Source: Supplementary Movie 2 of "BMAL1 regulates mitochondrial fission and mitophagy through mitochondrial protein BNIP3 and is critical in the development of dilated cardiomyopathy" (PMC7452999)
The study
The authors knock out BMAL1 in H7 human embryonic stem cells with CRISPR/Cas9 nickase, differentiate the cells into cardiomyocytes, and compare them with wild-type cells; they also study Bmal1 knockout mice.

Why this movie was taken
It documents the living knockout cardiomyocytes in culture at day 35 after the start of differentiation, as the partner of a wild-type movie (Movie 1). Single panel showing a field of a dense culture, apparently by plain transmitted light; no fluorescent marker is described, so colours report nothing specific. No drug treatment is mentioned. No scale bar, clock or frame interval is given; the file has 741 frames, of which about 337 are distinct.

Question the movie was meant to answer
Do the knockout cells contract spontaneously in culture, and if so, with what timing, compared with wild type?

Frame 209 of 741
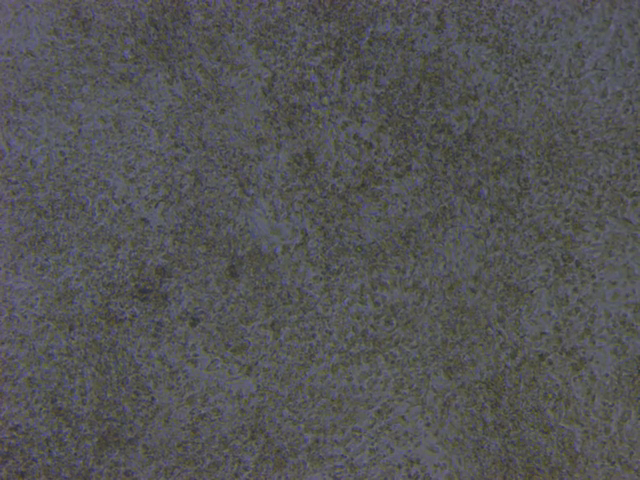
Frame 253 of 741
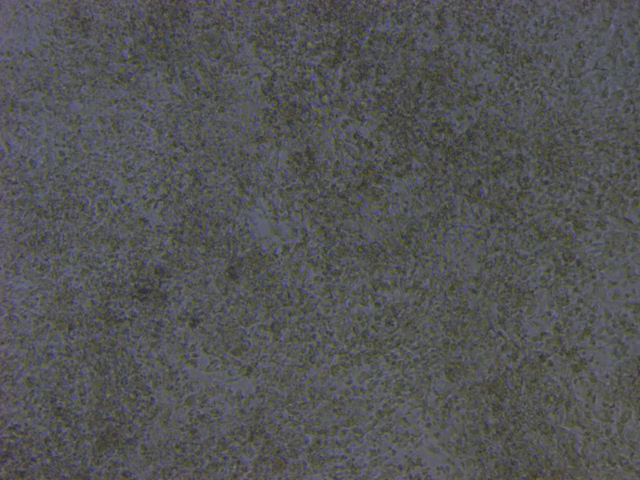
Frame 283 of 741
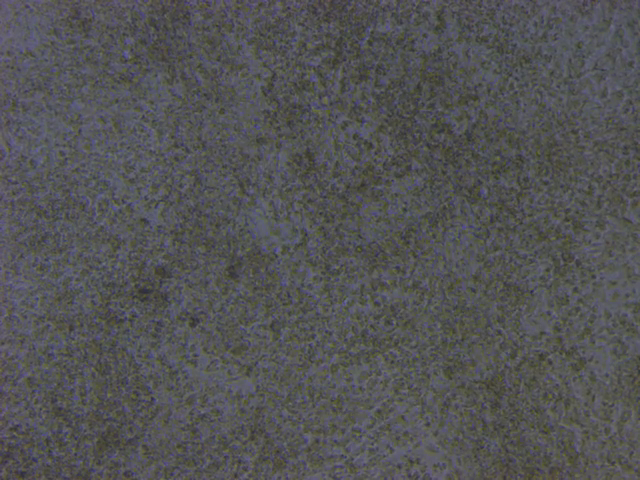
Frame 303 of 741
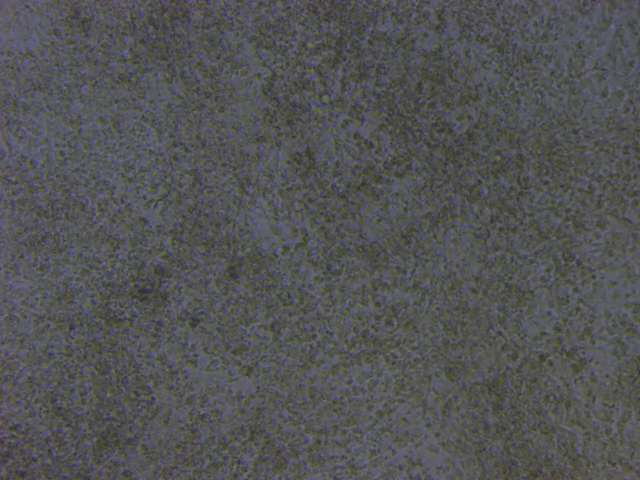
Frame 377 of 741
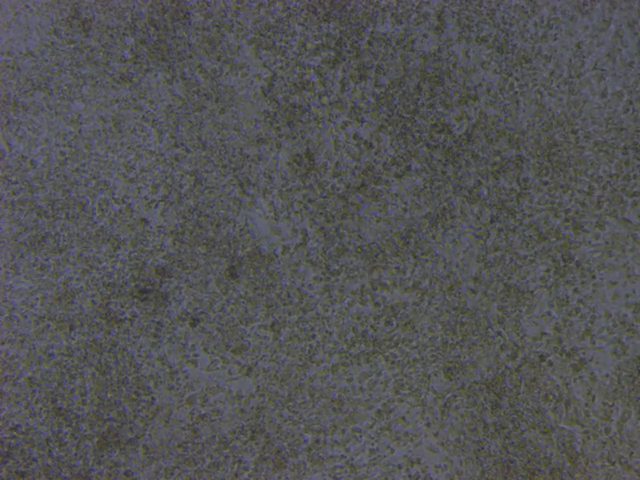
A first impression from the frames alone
The far group keeps a steady beat straight through the sheet's silence and fills in the two beats the sheet misses. The far group moves at about frames 203, 225, 253, 275, 303 and 327, about 22-28 frames apart. The first four of these accompany whole-sheet beats. The sheet then stops after its peak near 284, but the far group contracts alone at the next two expected times, and the sheet returns with onset near 351, about one more cycle later. The sheet's long gap (about 70 frames) is therefore close to three far-group cycles. Inference: the rhythm did not stop in this part of the culture; delivery to the main sheet failed twice. This resembles exit block or 3:1 conduction and is more specific than two unrelated centres. The margin side broke the pattern first, moving early near 295 while the far group stayed on schedule near 303, so the two sides are coordinated in the run and then part. A later stretch is less tidy (solo beats near 634 and 662, then sheet beats near 673 and 692), so locking is not constant.

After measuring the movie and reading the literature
A corner region beats without the main sheet
In one BMAL1-knockout heart-cell movie the lower-right corner beats by itself seven times while the main sheet stays still, but the beat that ends the silence enters from the opposite (left) edge, so the sheet did not simply miss two of the corner's beats.

A sheet of heart muscle cells usually beats as one because each cell excites its neighbours. What follows is read from motion in one knockout movie; voltage was not recorded, so electrical block and any effect of genotype are untested.

The observation holds. A lower-right region contracts at frames 202, 225, 252, 274, 303 and 327, about 25 frames apart. The sheet contracts with the first four, stays still for the next two and returns at 353. Solo beats occur 7 times in the movie, 19-56 frames after the preceding sheet beat. They are strong, local and directed toward the lower-right corner, while in the sheet-led beat at 355 the same tissue is pulled the opposite way. Drag, drift and noise are excluded.

The mechanism is only partly right. The reader proposed one rhythm whose delivery failed twice, like 3:1 conduction. None of the 7 solo beats has a sheet beat within 12 frames, although the sheet had time to recover, so failed capture is a fair inference. But the return beat enters from the left edge: left 347, sheet 353, lower right last or nearly so, and the lower right makes no pull of its own then. Left-edge motion precedes 18 of 18 sheet beats, weakly in some. A 75-frame silence recurs at 454-530 with no lower-right beats, so the three-cycle length is not evidence for a hidden clock.

Several measurements cut the other way. In the four run beats the lower right leads the sheet by 3-5 frames and starts almost together with the left edge, so they were linked, perhaps below the field. Later sheet beats fall near the extrapolated lower-right phase in 7 of 10 cases. Left-only movements, including the one near 295, all follow sheet beats by 9-13 frames; they look like after-movements, so the left edge is not shown to be a second centre. A single-source block therefore remains possible. I prefer an intermittent corner focus, loosely coupled to a sheet that is entered from the left (about 55%).

The wild-type movie shows one frequency in 48 of 48 blocks, but at four frames per beat this tests little.

The paper reports slow, irregular beating and altered conduction, nothing regional in the passages read. Its Fig. 4C knockout trace contains five small deflections about 0.9 s apart, running across the irregular large spikes: possibly a second rhythm, plotted and not discussed. The nearest paper opened, PMC8920264, reports pacemaker sites that move in ordinary stem-cell cultures. What remains new is a region beating without capture in a BMAL1-null culture: a new case of a known kind.

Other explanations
1. Exit block / 3:1 delivery from one LR rhythm (first reading), about 20%. For: LR keeps its spacing at 303 and 327, leads in 4 of 18 sheet beats by 3-5 frames (and by about 1 frame at 688 by template, though the block map puts LR last there), and the sheet returns at 352.8 against an extrapolated 352.3. Against: the return enters from the left, LR does not beat then, and one phase match this close has roughly a 1-in-6 chance. Later sheet beats sit at LR-clock phases .02 .91 .78 .05 .03 .86 .85 .88 .59 .31: 7 of 10 lie within .15 of 0, which favours it, but LR was silent for most of that stretch.
2. A common off-field source reaching both lower corners, whose route to left and sheet failed from 303, about 20%. For: near-simultaneous corner onsets. Against: no source is seen. The left after-movement at 292 could leave that margin refractory at 303, not at 327.
3. Protected (parasystolic) LR focus, compatible with the best account. For: late intervals 26.7, 29.6, 27.7 run through one sheet beat at 670 without reset (1 event). Against: LR has no solo beats in silences at 385-411 and 481-519, and its margin shortens in sheet beats too, so the sheet may invade it.
4. Passive drag, drift or frozen frames for the solo beats: about 1%.

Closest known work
Nearest opened: PMC8920264 (opened in part): the pacemaker region relocates between beats in 2D stem-cell-derived cardiomyocyte cultures in 21 of 30 MEA recordings. Same: unstable competing pacemaker sites in ordinary cultures. Left as new here: a region that beats alone without capturing the sheet, in a BMAL1-null culture.
PMC7452999 (source, opened): same cells, slow irregular beating; no regional analysis.
PMC4452796 (opened in part): neonatal rat monolayers; lower coupling and more automaticity said to favour more active regions.
PMC12900431 (opened in part): modulated parasystole with conduction delay into and out of a focus, built from phase resetting of human iPSC cardiomyocyte spheroids; not a knockout monolayer.
PMC5644204 (opened in part): heterogeneous conduction slowing and block in progenitor/rat co-cultures.
PMC6864514 (abstract only): source-sink mismatch for small pacemaker tissue.
PMC8265216 (abstract only): cardiomyocyte Bmal1 deletion changes ion channel expression and heart rate in mice.
None found reports dissociated regional beating in BMAL1-null human cardiomyocytes (10 title/abstract searches, so absence is weak).

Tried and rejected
Passive drag for solo beats: rejected by opposite displacement directions. Drift or focus artefact: rejected, motion is local. Steady LR clock through the whole movie: rejected, silent at 385-411 and 481-519. LR as driver of the return beat: not supported by activation order. Left edge as a second independent centre, which I first proposed: withdrawn, 7 of 7 left-only movements follow a sheet beat by 9-13 frames. LR-margin strain to decide whether the sheet invades LR: rises in sheet beats too, so undecided. Onset estimates at 20-30% thresholds were disturbed by baseline recovery; half-height values are used for the left-lead count. Sheet gaps as exact multiples of one cycle: rejected, 32, 42, 56 and 63 also occur.

